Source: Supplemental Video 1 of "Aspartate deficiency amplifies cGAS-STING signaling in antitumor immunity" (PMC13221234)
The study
The authors use aminooxyacetic acid (AOA), an aminotransferase inhibitor that lowers cellular aspartate, with or without added aspartate, in cultured human and mouse cells and in mouse tumors, and test what this does to cGAS-STING signaling, the pathway that senses DNA in the cytosol.

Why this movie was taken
It belongs to a set of three videos that look at mitochondria and mitochondrial DNA (mtDNA) by 2D structured illumination microscopy. This one is labeled Mock, the untreated control. Red is most likely mitochondria and green DNA (mtDNA), but the text does not name the labels used for these videos. The cell line is not stated; related images in the same figure use BJ-5ta human fibroblasts. Single panel; 15 frames, clock 0 to 420 s, so about 30 s apart. Scale bar 1 µm.

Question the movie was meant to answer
In control cells, where is the green signal relative to the mitochondria over 7 min, and does the position or the shape of the mitochondria change?

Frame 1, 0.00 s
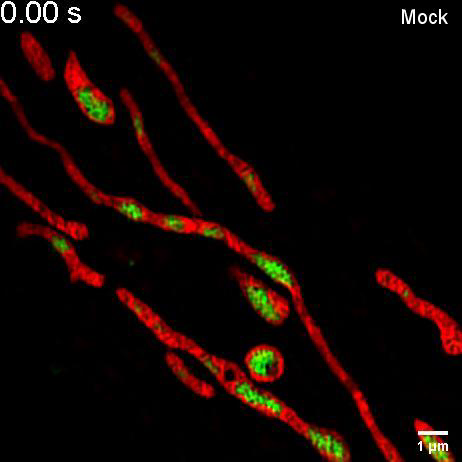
Mitochondria in these cells carry their own genome: mtDNA is packed with proteins such as TFAM into nucleoids, which sit in the matrix near the folded inner membrane. Two membranes normally keep this DNA away from cGAS. If it reaches the cytosol, cGAS can bind it and make cGAMP, which activates STING. The study lowers aspartate with AOA, which blocks aminotransferases such as GOT1 and GOT2. This untreated control shows how well mitochondria hold their DNA without that stress.

At the start, containment looks intact. Nearly all the DNA signal (probably mtDNA) lies inside mitochondria, bordered by mitochondrial label; one faint speck and a still dimmer patch in the cytosol are too weak to call released DNA. The network mixes long, thin tubules with short pieces and one sphere about 1.3 µm across. Fine cross-striations in several tubules probably reflect cristae. DNA collects where mitochondria are wide, in beads along the tubules and in the rounded bodies, while thin stretches have little. These patches reach 1 to 2 µm, far larger than the roughly 100 nm nucleoids known from other work, so they are probably clusters, perhaps enlarged by the dye or by imaging stress. So even control mitochondria are not uniformly slender, and a single frame cannot show whether the swellings are stable or forming.

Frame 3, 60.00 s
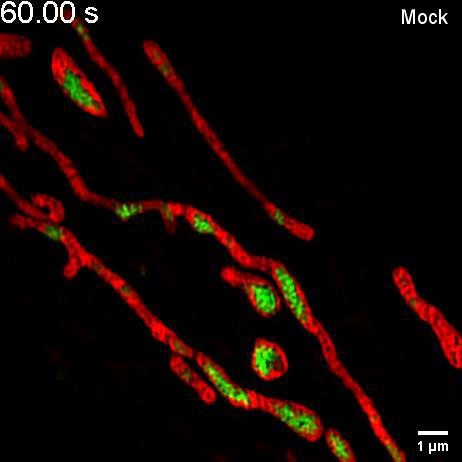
Mitochondria are remodelling within a minute while holding on to nearly all their DNA signal. Two slender tubules slide in opposite directions along roughly parallel paths, one by about 3 µm and the other by about 1.6 µm, so this is not stage drift; motors on microtubules probably pull them.

The long lower mitochondrion reaches the branched one and now looks continuous with it, suggesting fusion, though overlap or tight docking would look similar. Near its former dark hole, it narrows to a gap just beside the DNA-rich segment, so fission there is likely but unproven. In other cells, ER-marked fission often occurs next to nucleoids.

A DNA-filled body rounds up and draws out a thin tail, while DNA beads on the upper tubule shift and a short side branch appears. The swellings are thus labile. One bead there is poorly bordered by mitochondrial label, but thin or out-of-focus membrane could explain that, so it is not evidence of release.

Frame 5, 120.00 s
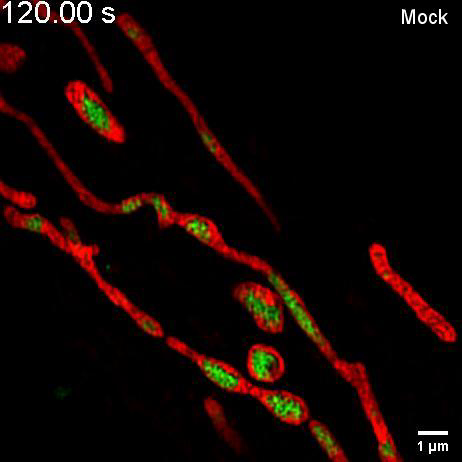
The lower mitochondrion now seems to divide without visibly losing DNA. The gap seen at 60 s was not lasting: the tubule looked continuous again at 90 s, drew out a DNA-poor neck, and now ends short of its former partner. Its bead-bearing end has pulled back by about 1.3 µm. Tension plus Drp1 constriction could explain this, though a neck too thin to resolve may remain.

Just beyond, two DNA-rich segments round up and the bridge between them narrows, while on the upper tubule one DNA patch lengthens as its segment thins. The DNA seems to follow the matrix space available, so the swellings are reshaping rather than simply growing. The tailed body reabsorbs its tail and becomes a plump oval.

The poorly bordered bead now has mitochondrial label around it, favouring the focus explanation. The tiny cytosolic speck persists and drifts, so it is probably a real object, but nothing shows it is released mtDNA.

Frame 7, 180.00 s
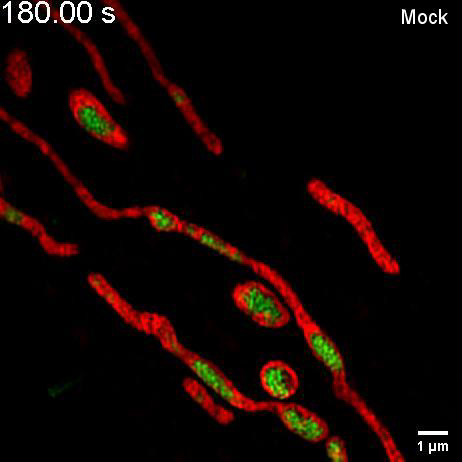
The lower mitochondrion keeps breaking and rejoining without spilling visible DNA. By 150 s it is continuous again where it seemed to divide at 120 s, so that split was either quickly reversed by fusion or never complete. By 180 s it has parted elsewhere, beside its former branch point, leaving DNA-poor ends about 0.9 µm apart. One fragment is kinked, as if released from tension; Drp1 could make such a cut, but is not labelled here.

Further along, the bridge between two DNA-filled swellings shortens, then stretches into a thin, DNA-poor neck without separating. On the upper tubule, the elongated DNA patch shortens from about 2.8 to 1.8 µm as its segment fattens, while another swelling flattens. DNA again follows the reshaping matrix.

Mitochondria also travel. A long, DNA-poor rod that had scarcely moved for the first 90 s is now carried about 3 µm without changing length, probably by microtubule motors. Nearby, a tubule tip retracts about 3 µm in the same direction, outpacing its DNA bead, so that end shortens and thickens.

A dim DNA-channel patch outside labelled mitochondria, faintly visible in most earlier frames, lengthens from about 0.6 to 1 µm and becomes a streak. Its identity is unclear, and no mitochondrion is seen releasing it.

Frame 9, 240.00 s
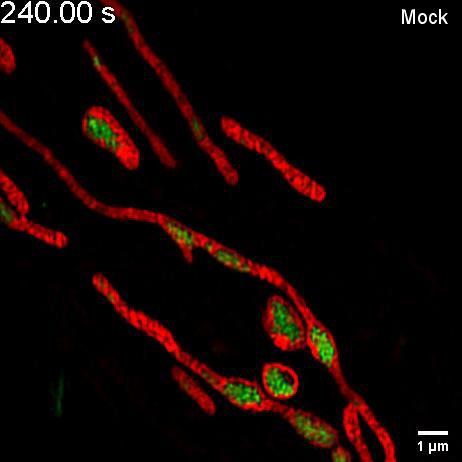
Mitochondria are being hauled in both directions along the cell, and their DNA is carried inside. The long, DNA-poor rod keeps going for another 3.4 µm or so at a fairly steady pace, while the neighbouring tubules advance the opposite way, probably pulled by opposing microtubule motors. One tubule shows how cargo follows: its tip first draws out about 1.3 µm into a thin point, leaving its DNA bead behind; then the tip stalls and fattens as the bead catches up. Traction on the outer surface probably stretches the tube before the matrix contents flow in.

The lower mitochondrion's gap has widened to about 1.4 µm, strengthening the case for fission. Its kink straightens and its nearer DNA patch compacts into a rounder swelling, again with no visible DNA loss.

An incoming tubule meets the long upper one, and a DNA-filled oval presses against it; docking or overlap could explain both contacts without fusion. A DNA-poor spur grows from the upper tubule.

The unlabelled streak outside mitochondria turns, lengthens from about 1 to 1.4 µm and roughly doubles its summed signal. No mitochondrion is seen feeding it; a filament or dim object swinging into the focal plane would brighten in the same way, so its identity remains unknown.

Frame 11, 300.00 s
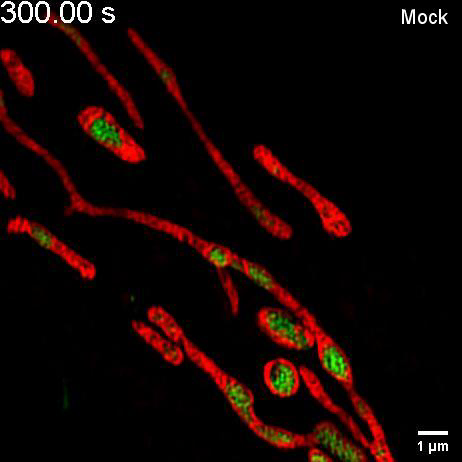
Mitochondria reverse their travel and test their contacts, while the earlier separation holds. The long, DNA-poor rod has stopped and turned back, retracing about 1.5 µm and swelling at its leading end, so opposing motors probably act on the same organelle. The tubule that met the long upper one advances past that contact by about 2 µm with its tip free, so the tip had only docked or overlapped. Its base, however, now runs into the upper tubule, and it could be a side branch. A small rod likewise seems to join the lower mitochondrion, then slips along it in the opposite direction. The lower mitochondrion itself stays parted from its former partner, both ends blunt and the gap about 2.1 µm, which favours completed fission.

DNA is redistributed within these tubes. The bridge between the lower swellings lengthens; DNA stretches toward it, then fills part of it as a separate patch, probably drawn from the swelling, though a focus shift is possible. On the upper tubule, the DNA above the growing spur compacts into a bead, leaving the spur nearly empty. A travelling tubule thins in the middle as its two DNA patches separate from about 4.2 to 5.6 µm.

The streak outside mitochondria fades, and a faint speck appears elsewhere, too isolated to match to the earlier one. Neither shows mtDNA release.

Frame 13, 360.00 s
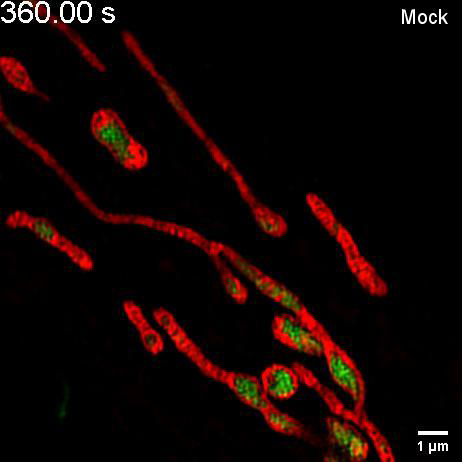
The upper tubule now redistributes its mtDNA around a junction, probably sending part of it into the side branch. Within 30 s a bead appears in the formerly near-empty spur, about 1.2 µm from the junction, as the junction bead dims; by 360 s the junction is bare and the spur tip has swollen around the DNA. The spur's gain is only about a third of the junction's loss; much of the rest probably joined the neighbouring patch, which brightens and stretches from about 1.2 to 2.3 µm along the tubule. The sums do not balance fully, so focus and fading contribute, but the simplest reading is movement within one matrix, by which a DNA-poor branch can acquire a genome. In other cells, nucleoids near a new tubule often ride into it with kinesin-driven extension (PMC7478960).

A travelling tubule gathers DNA in a bulbous end as the shaft behind it thins. The isolated DNA-filled oval pinches at its waist, but DNA still spans it, so this is not division.

The long, DNA-poor rod carries on back the way it came, by a further 2.3 µm. The lower mitochondrion and its former partner are now about 2.5 µm apart, and the small rod has slipped free, confirming a passing contact. The extramitochondrial streak persists, so its fading was not a loss; no release is seen.

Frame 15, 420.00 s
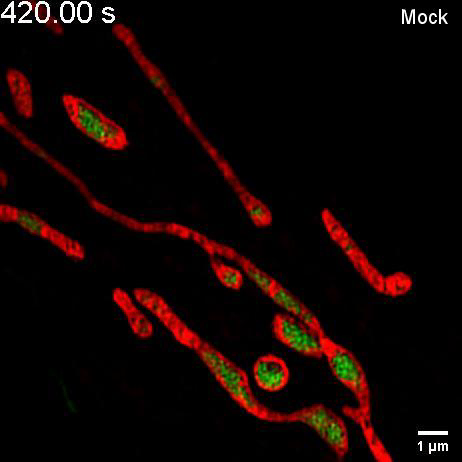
The lower mitochondrion reopens a constriction instead of dividing, bringing DNA clusters together. Two patches were still split by a band of mitochondrial label at 390 s; by 420 s they form one stretch about 2.5 µm long, joined by a DNA-poor bridge to the next swelling. The nucleoids may simply be neighbours now rather than merged. The isolated oval also loses its waist, supporting the reading that its pinch was not division.

The spur shortens and rounds but keeps its DNA, which strengthens the case for transfer into it. Beside the upper tubule, a free-tipped process withdraws about 2.3 µm, either absorbed or sliding back alongside. A DNA-poor rod curls its tip, and the sphere pulls clear of its neighbour.

Over 7 min, control mitochondria move, reshape and probably divide, while nearly all DNA signal stays enclosed. The dim streak outside persists, unidentified, so containment here does not require a static network.

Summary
Mitochondria keep their own genome in the matrix behind two membranes, away from cGAS. In this untreated cell they hold nearly all visible DNA signal, probably mtDNA, while moving and reshaping constantly. Tubules slide in opposite directions by 60 s. A DNA-poor rod travels about 6.4 µm between 120 and 240 s, then turns and retraces about 4.6 µm by 390 s, probably under opposing microtubule motors. The lower mitochondrion meets a branched partner at 60 s, appears to break and rejoin between 120 and 150 s, then parts at 180 s. The gap reaches about 2.5 µm by 360 s, which favours completed fission, probably by Drp1, though that is not labelled. A small rod only passes the lower mitochondrion (270 to 360 s), whereas a free-tipped process beside the upper tubule may be a side branch. DNA patches lengthen, shorten and shift as their tubules thin or fatten: one bead appears in a side branch between 300 and 360 s, and two patches come together by 420 s. No mitochondrion is seen releasing DNA.

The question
The DNA signal lies almost entirely inside mitochondria, bordered by their label, from 0 to 420 s; at most about 1.5% of it lies outside in any frame. The same measure finds roughly 16 to 25% outside labelled mitochondria in the companion AOA video, though focus, crowding and dim label could inflate that, and these are single fields. DNA position within mitochondria changes (0, 120, 300 and 420 s), and mitochondrial shape and position change markedly (120, 240, 300 and 420 s). The movie therefore answers the shape and movement question clearly, but containment only partly. A faint streak outside labelled mitochondria (240, 300 and 420 s) and tiny specks remain unidentified. DNA signal falls by about 27 to 33% in the isolated oval and, from 60 s, in the sphere, with little or no loss of mitochondrial label; bleaching is the likeliest cause, but thin optical planes and 30 s intervals could miss brief or dispersed release, and the dyes are not confirmed.

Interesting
1. DNA fills micrometre-wide swellings even in this control. Swellings in tubules reshape, whereas the free sphere stays nearly round at about 1.2 to 1.4 µm for 7 min. Clustered nucleoids under membrane tension could explain the former: reversible pearling moves nucleoids in other cells (PMC13627768), and A549 cells carry DNA-rich swellings in ordinary culture (PMC7993880). Dye or light stress could contribute to both. Fairly sure of the pattern, unsure of the cause. Test with lower light, and with TFAM and anti-DNA staining in unimaged cells.

2. A nearly empty spur gains a DNA bead as its junction loses one (300 to 360 s), and keeps it to 420 s. The spur gains only about a third of what the junction loses, and the neighbouring patch grows too. Branches may acquire genomes by movement within the matrix, as seen with kinesin-driven tubules elsewhere (PMC7478960). Moderately sure; focus could mislead. Test with fast 3D imaging of tagged TFAM and a matrix marker.

3. The streak outside mitochondria starts as a dim patch in the first frame, lengthens from about 0.3 to 1.4 µm, is brightest overall near 240 s and then weakens unevenly. It could be dye debris, a filament turning through focus, a dim mitochondrion or cytosolic DNA. Very unsure. Test with DNase treatment after permeabilisation, mtDNA FISH, cGAS labelling, and cells depleted of mtDNA.

